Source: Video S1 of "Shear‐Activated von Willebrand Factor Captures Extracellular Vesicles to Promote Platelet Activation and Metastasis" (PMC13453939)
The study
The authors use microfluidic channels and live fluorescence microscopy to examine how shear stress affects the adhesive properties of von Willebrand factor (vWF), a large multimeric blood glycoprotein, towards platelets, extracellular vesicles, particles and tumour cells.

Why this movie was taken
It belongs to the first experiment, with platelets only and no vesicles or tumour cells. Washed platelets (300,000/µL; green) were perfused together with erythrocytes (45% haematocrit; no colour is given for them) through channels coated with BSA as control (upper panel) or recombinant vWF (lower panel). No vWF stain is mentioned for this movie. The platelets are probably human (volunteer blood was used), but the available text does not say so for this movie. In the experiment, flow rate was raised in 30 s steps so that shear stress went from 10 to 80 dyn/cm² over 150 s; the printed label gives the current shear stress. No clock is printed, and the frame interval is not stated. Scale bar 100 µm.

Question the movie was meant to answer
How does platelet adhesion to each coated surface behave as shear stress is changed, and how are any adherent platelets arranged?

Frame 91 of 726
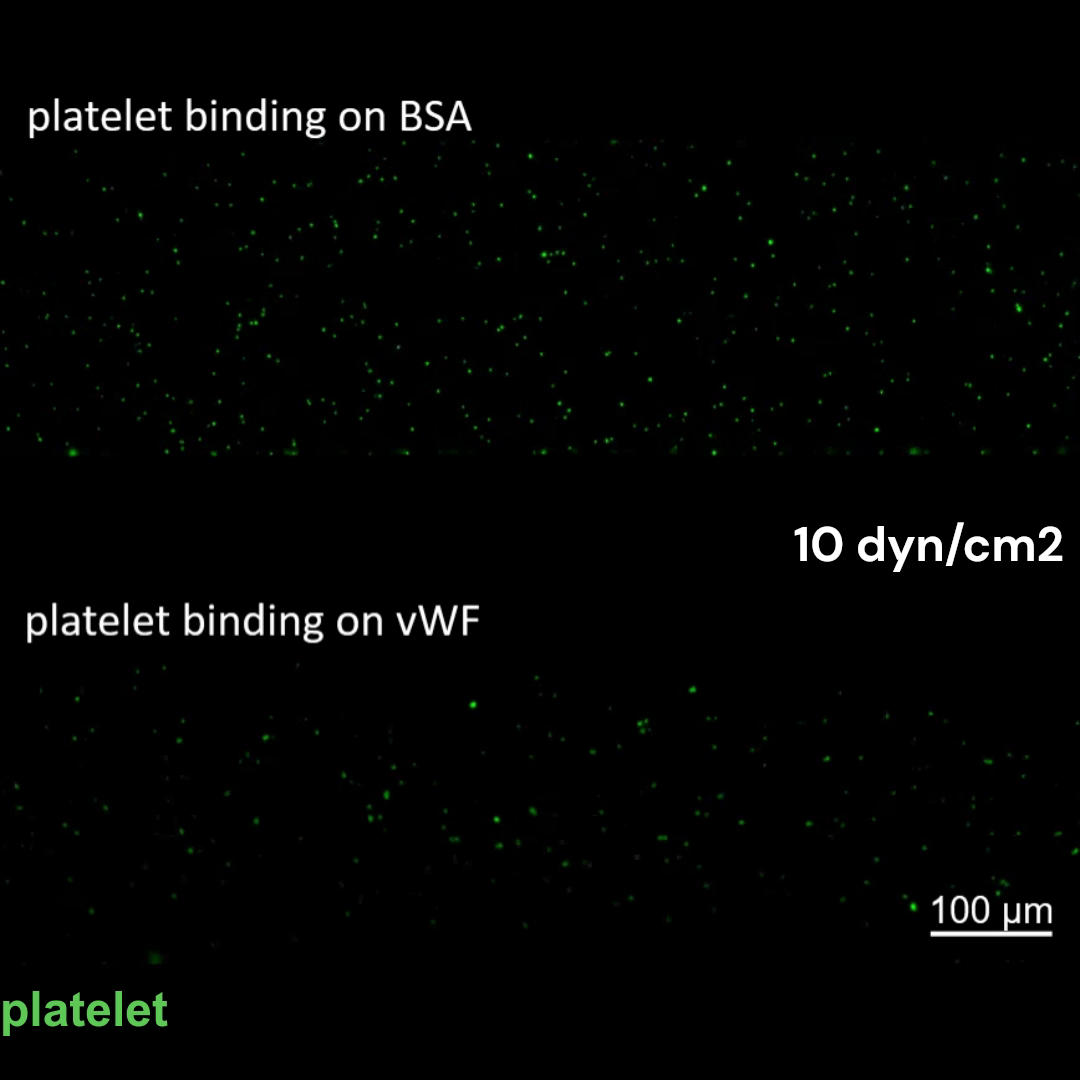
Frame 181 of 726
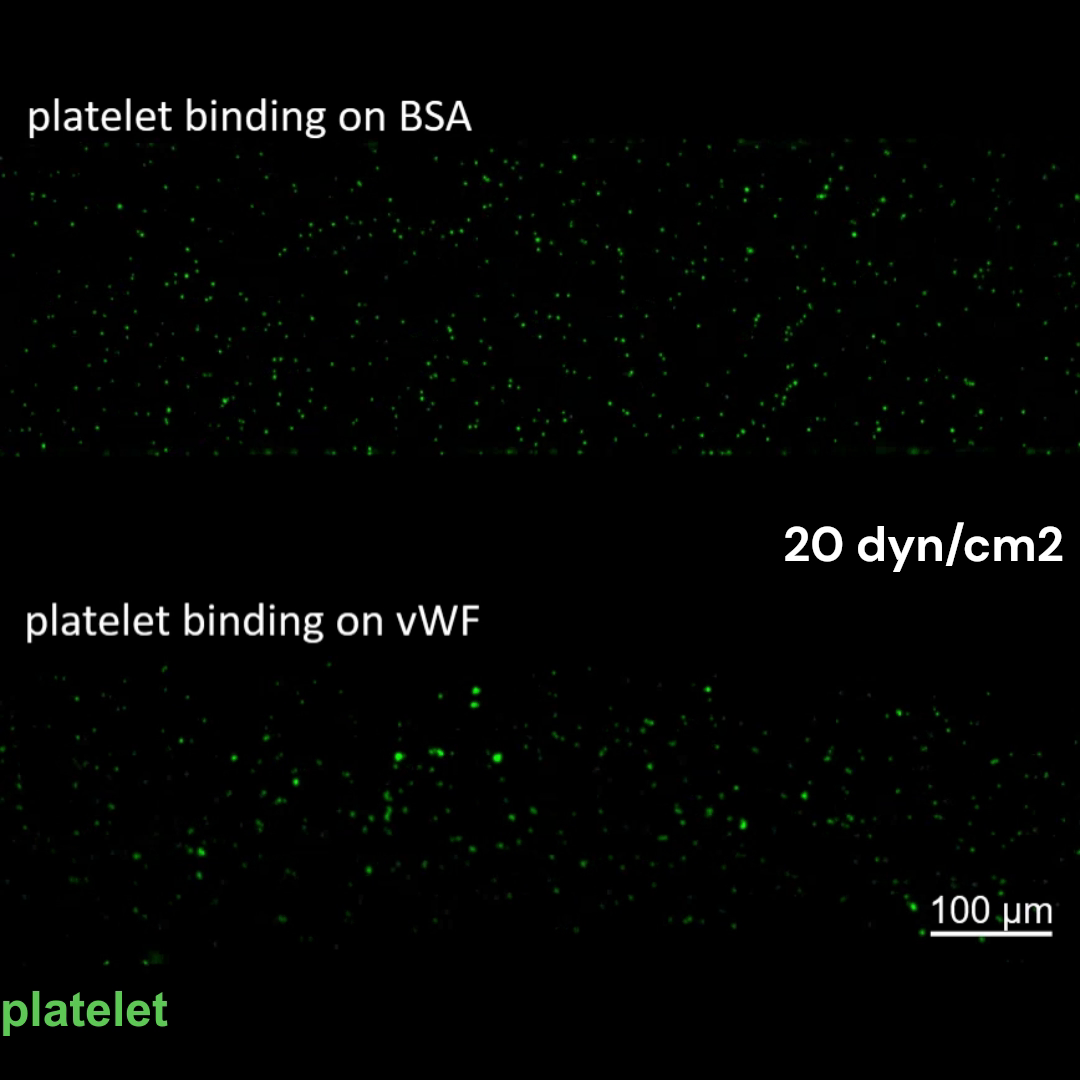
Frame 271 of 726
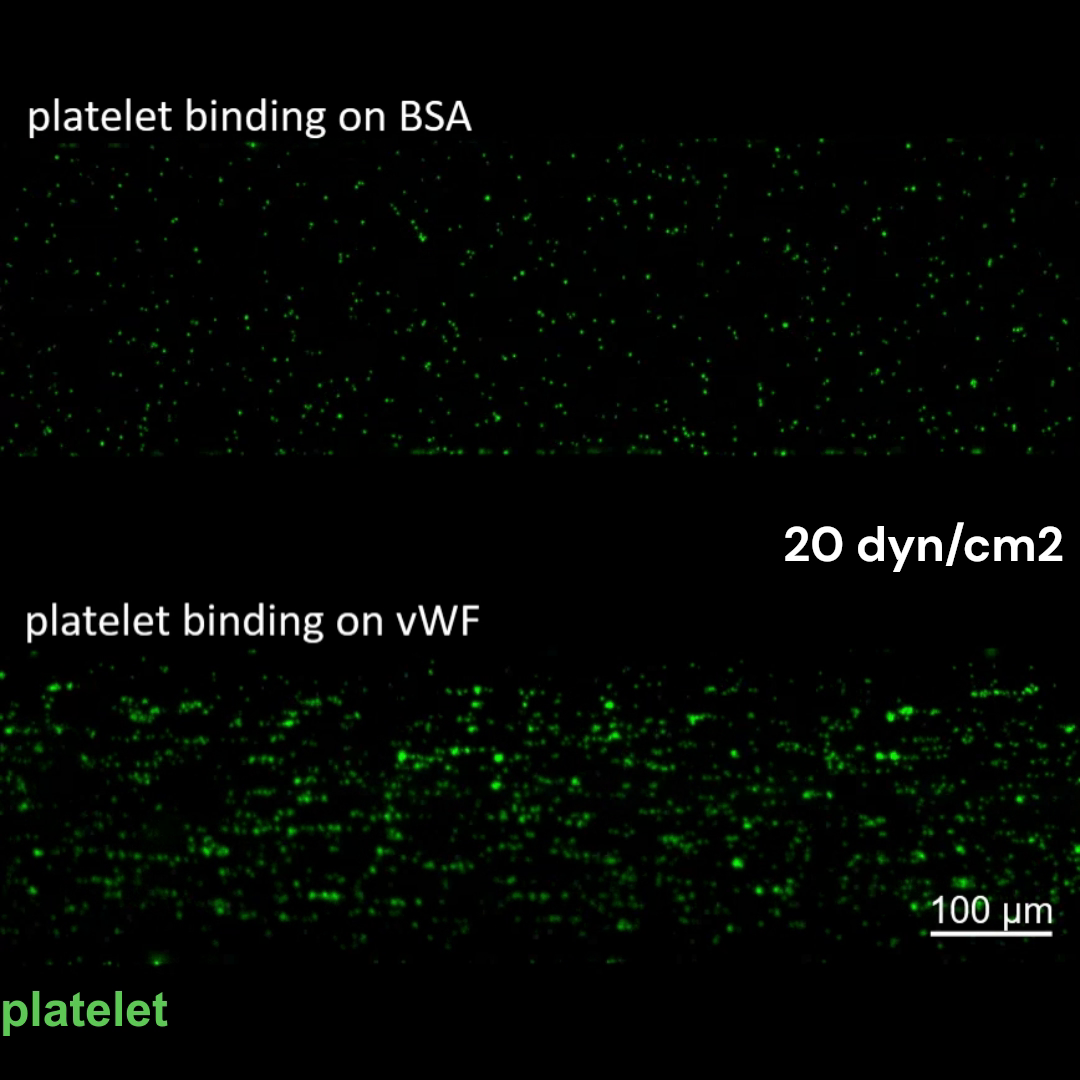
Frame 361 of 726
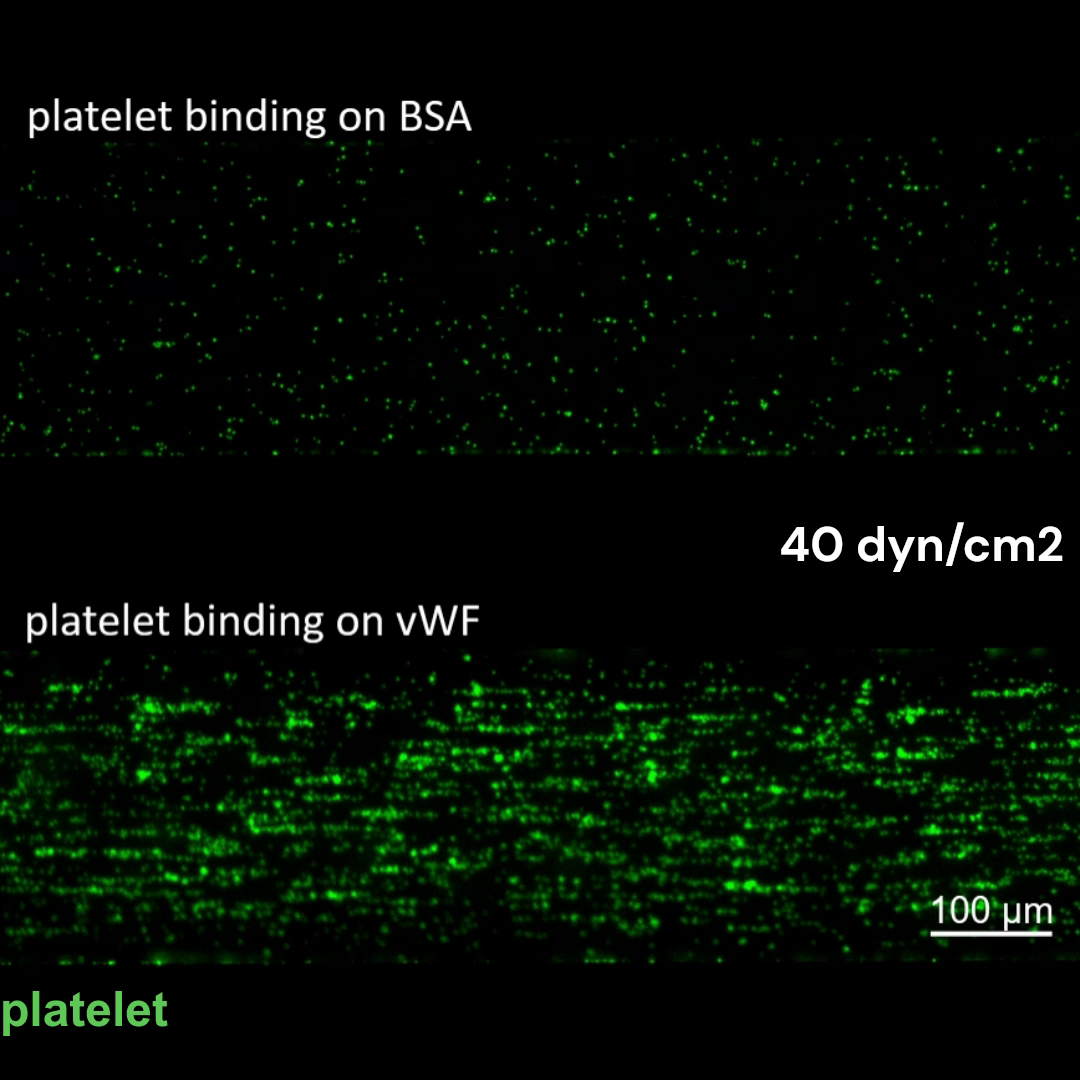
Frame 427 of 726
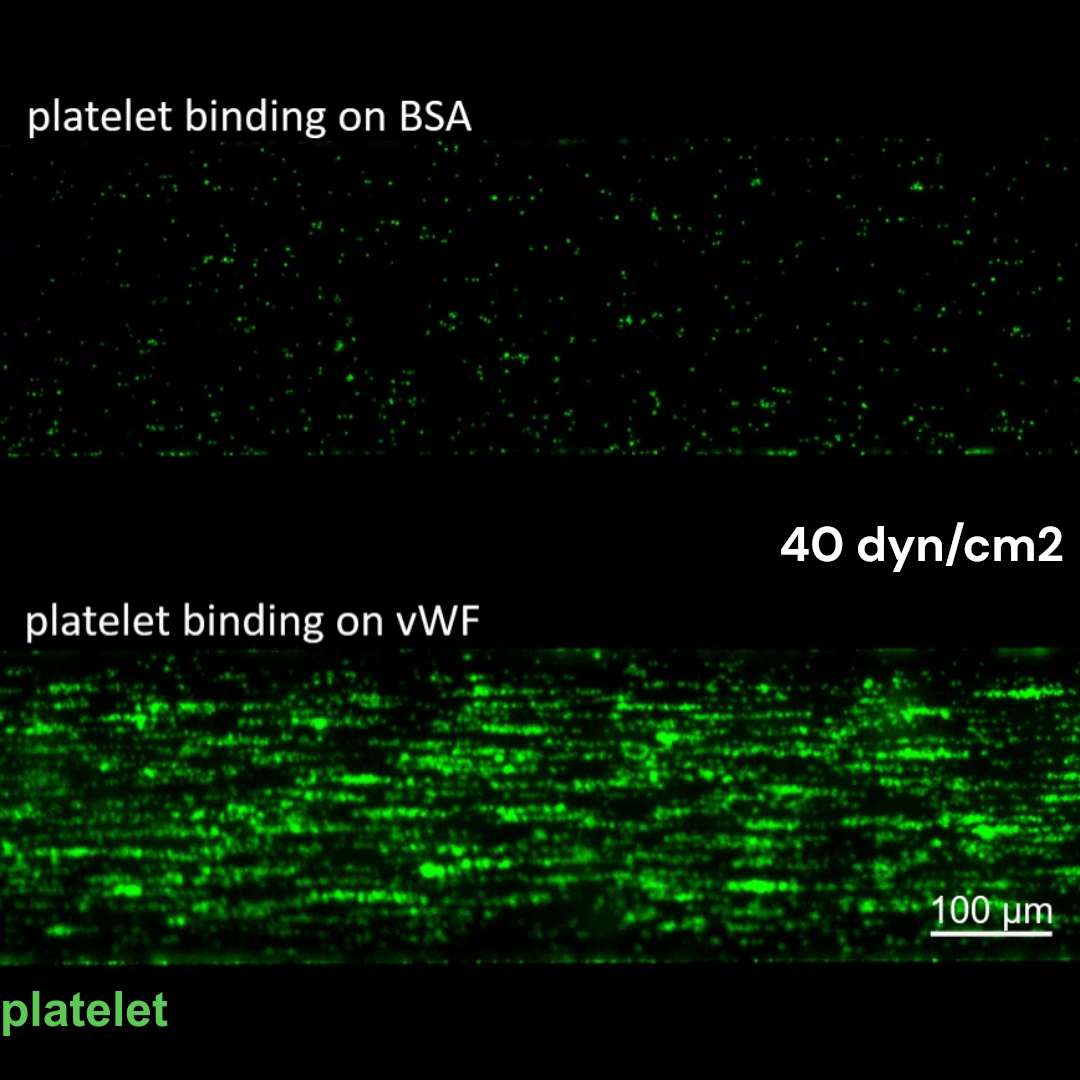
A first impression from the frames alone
Capture on vWF surges just as both surfaces become less able to hold platelets. Seen: at about frames 193-199, well after the 20 dyn/cm² label appears, platelets on both coatings abruptly keep their places less. Capture on vWF then takes off, with platelets roughly tripling by frame 271 and lining up in rows, while BSA gains only slightly. Known: flow can extend vWF and expose A1, and GPIbα-A1 bonds can last longer under moderate force. Inference: a real flow step probably started vWF capture. It is notable that more turnover and more net capture begin together. The alternative is a time-dependent trigger, such as ADP or vWF released by platelets reaching a threshold, that merely coincides with a flow step or a break in recording.

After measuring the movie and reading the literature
Faster flow loosens platelets yet boosts capture
In one recording, when the flow apparently speeds up (later than the printed label says), platelets on both surfaces suddenly slide along more, while only the surface coated with the clotting protein vWF starts to collect platelets quickly and in rows, as expected for a flow-activated adhesive.

What cannot be tested comes first: there is no flow log, constant-flow control or receptor block here, and only one vWF and one BSA panel. The timing is seen; its cause is inferred.

The event is real. Between the images at 187 and 199, platelets in both panels stop keeping their places: chance-corrected retention falls from 0.60 to 0.15 on BSA and from 0.89 to 0.42 on vWF. Much of this is downstream sliding, near 10 µm per image on BSA, so platelets hold position less but do not simply leave. On vWF, capture takes off together with it. Counts go from 278 to 813 by frame 271, against 514 to 519 on BSA, with the linear break at 197-203. New platelets that then stay for four images rise from 9.5 to 36.6 per image on vWF and fall from 12.9 to 8.4 on BSA, far above chance. Rows appear in the same interval on vWF only. One result goes against a clean onset: on a log scale the break is ambiguous, so growth was already accelerating.

A flow step is the best cause. The labels change at exact fifths of both movies, with no drop in retention there. Drops come instead at about 193, 379-385 and 571-577, every 32 images, and every 11 images in both panels of Video S2. Of 12 expected panel-steps, 10 are clear, one (BSA, second) is marginal and one (BSA, third) absent. Only three steps are visible where the stated ramp needs four, so the stress at any moment cannot be read from the label. That images labelled 20 dyn/cm² before frame 193 were still at the first level is an inference.

The capture surge does not repeat well: in S2 neither of two vWF panels shows a comparable take-off at the first drop, only a modest gain. A chemical contribution from platelets therefore stays open.

The biology is ordinary. Higher drag and a more adhesive vWF predict greater mobility with greater capture. The source paper reports shear-driven binding, rows and the balance of A1 opening against drag; its Figure S6 shows that deleting A1 reduces but does not abolish platelet binding, so A1 is not the sole route. PMC7488753 already describes rolling platelets giving way to strings as shear rises, and PMC5567343 gives the extension and tension thresholds. What remains is a caution: in these two supplementary movies, the printed stress does not line up with the visible steps.

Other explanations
1. Time-dependent trigger (ADP, released vWF) coinciding with a flow step. For: prior acceleration on a log scale; no matching take-off in S2 at its first drop; delta-A1 vWF still gains platelets. Against: linear break within 1-2 images of the retention drop; row formation starts there too. About 12% as the main cause of the surge; a contribution to later growth is plausible. Constant-flow control cannot be run.
2. Recording gap. Against: a gap affects one image pair, but BSA retention stays low (0.15 -> 0.28) for at least seven pairs. About 2%. In S2 the drop is mainly one pair, so a gap is harder to exclude there, though it would have to recur every 11 images in both panels.
3. Longer frame interval from 193. For: lowers retention in both panels. Against: before the step, BSA at lag 3-4 has stuck fraction 0.34-0.28 with a broad tail; after it, lag 1 gives 0.20 with most sliders at 8-25 px and few beyond; lasting arrivals move in opposite directions. About 4%.
4. More delivery only. For: faster flow brings more platelets. Against: lasting arrivals on BSA fall, and rows form on vWF. About 7%.
5. Focus, gain, threshold or crowding artefact. Against: steady spot brightness, four thresholds, chance matches at most 2.2 of 36.6 arrivals through frame 271. About 1%.

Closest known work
Nearest: PMC7488753 (opened in part). BioFlux, immobilised VWF: as shear rises, single rolling platelets switch within tens of seconds to platelet-decorated strings, some of which detach; BSA is the low control. Same: more mobility together with more string-like adhesion. Differs: whole blood with added soluble VWF and a continuous ramp; with washed platelets and no soluble VWF it finds adhesion lost at high shear, which does not match this movie simply and leaves room for platelet-released vWF.
PMC13453939 (source, opened): shear-driven capture, rows, A1-versus-drag balance; no per-step turnover.
PMC5567343 (opened in part): single VWF molecules extend above about 15 dyn/cm², then need a tension threshold to bind GPIb alpha; no platelets on a coated surface.
PMC5660260 (opened in part): VWF margination, stretching and adhesion; collagen-coated BioFlux; no step response.
PMC5021522 (abstract only): force slows VWF-GPIb dissociation by catch bonds while platelets translocate.
Left as new: only the step-resolved timing in one recording and the caption misregistration; no new biological principle.

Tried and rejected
Time-stretch test with lags 1-4. Brightness of persistent spots. Break fits at four thresholds, linear and log; log version ambiguous and counts against a clean onset. Search for drops at label changes: none. Chance-match correction by shifted images for retention and lasting arrivals: conclusions unchanged. BSA third step: absent. BSA dip at 529-541 set aside because bright aggregates cross the panel. Matching Fig 1E rates to movie slopes by label or by detected step: neither fits, no claim made. A dip in the lower S2 panel at frame 31 (0.28) is off the series and not in the upper panel; it coincides with a sudden extra area and recovers in one image. vWF displacements after about frame 300 are not interpretable because rows are crowded.

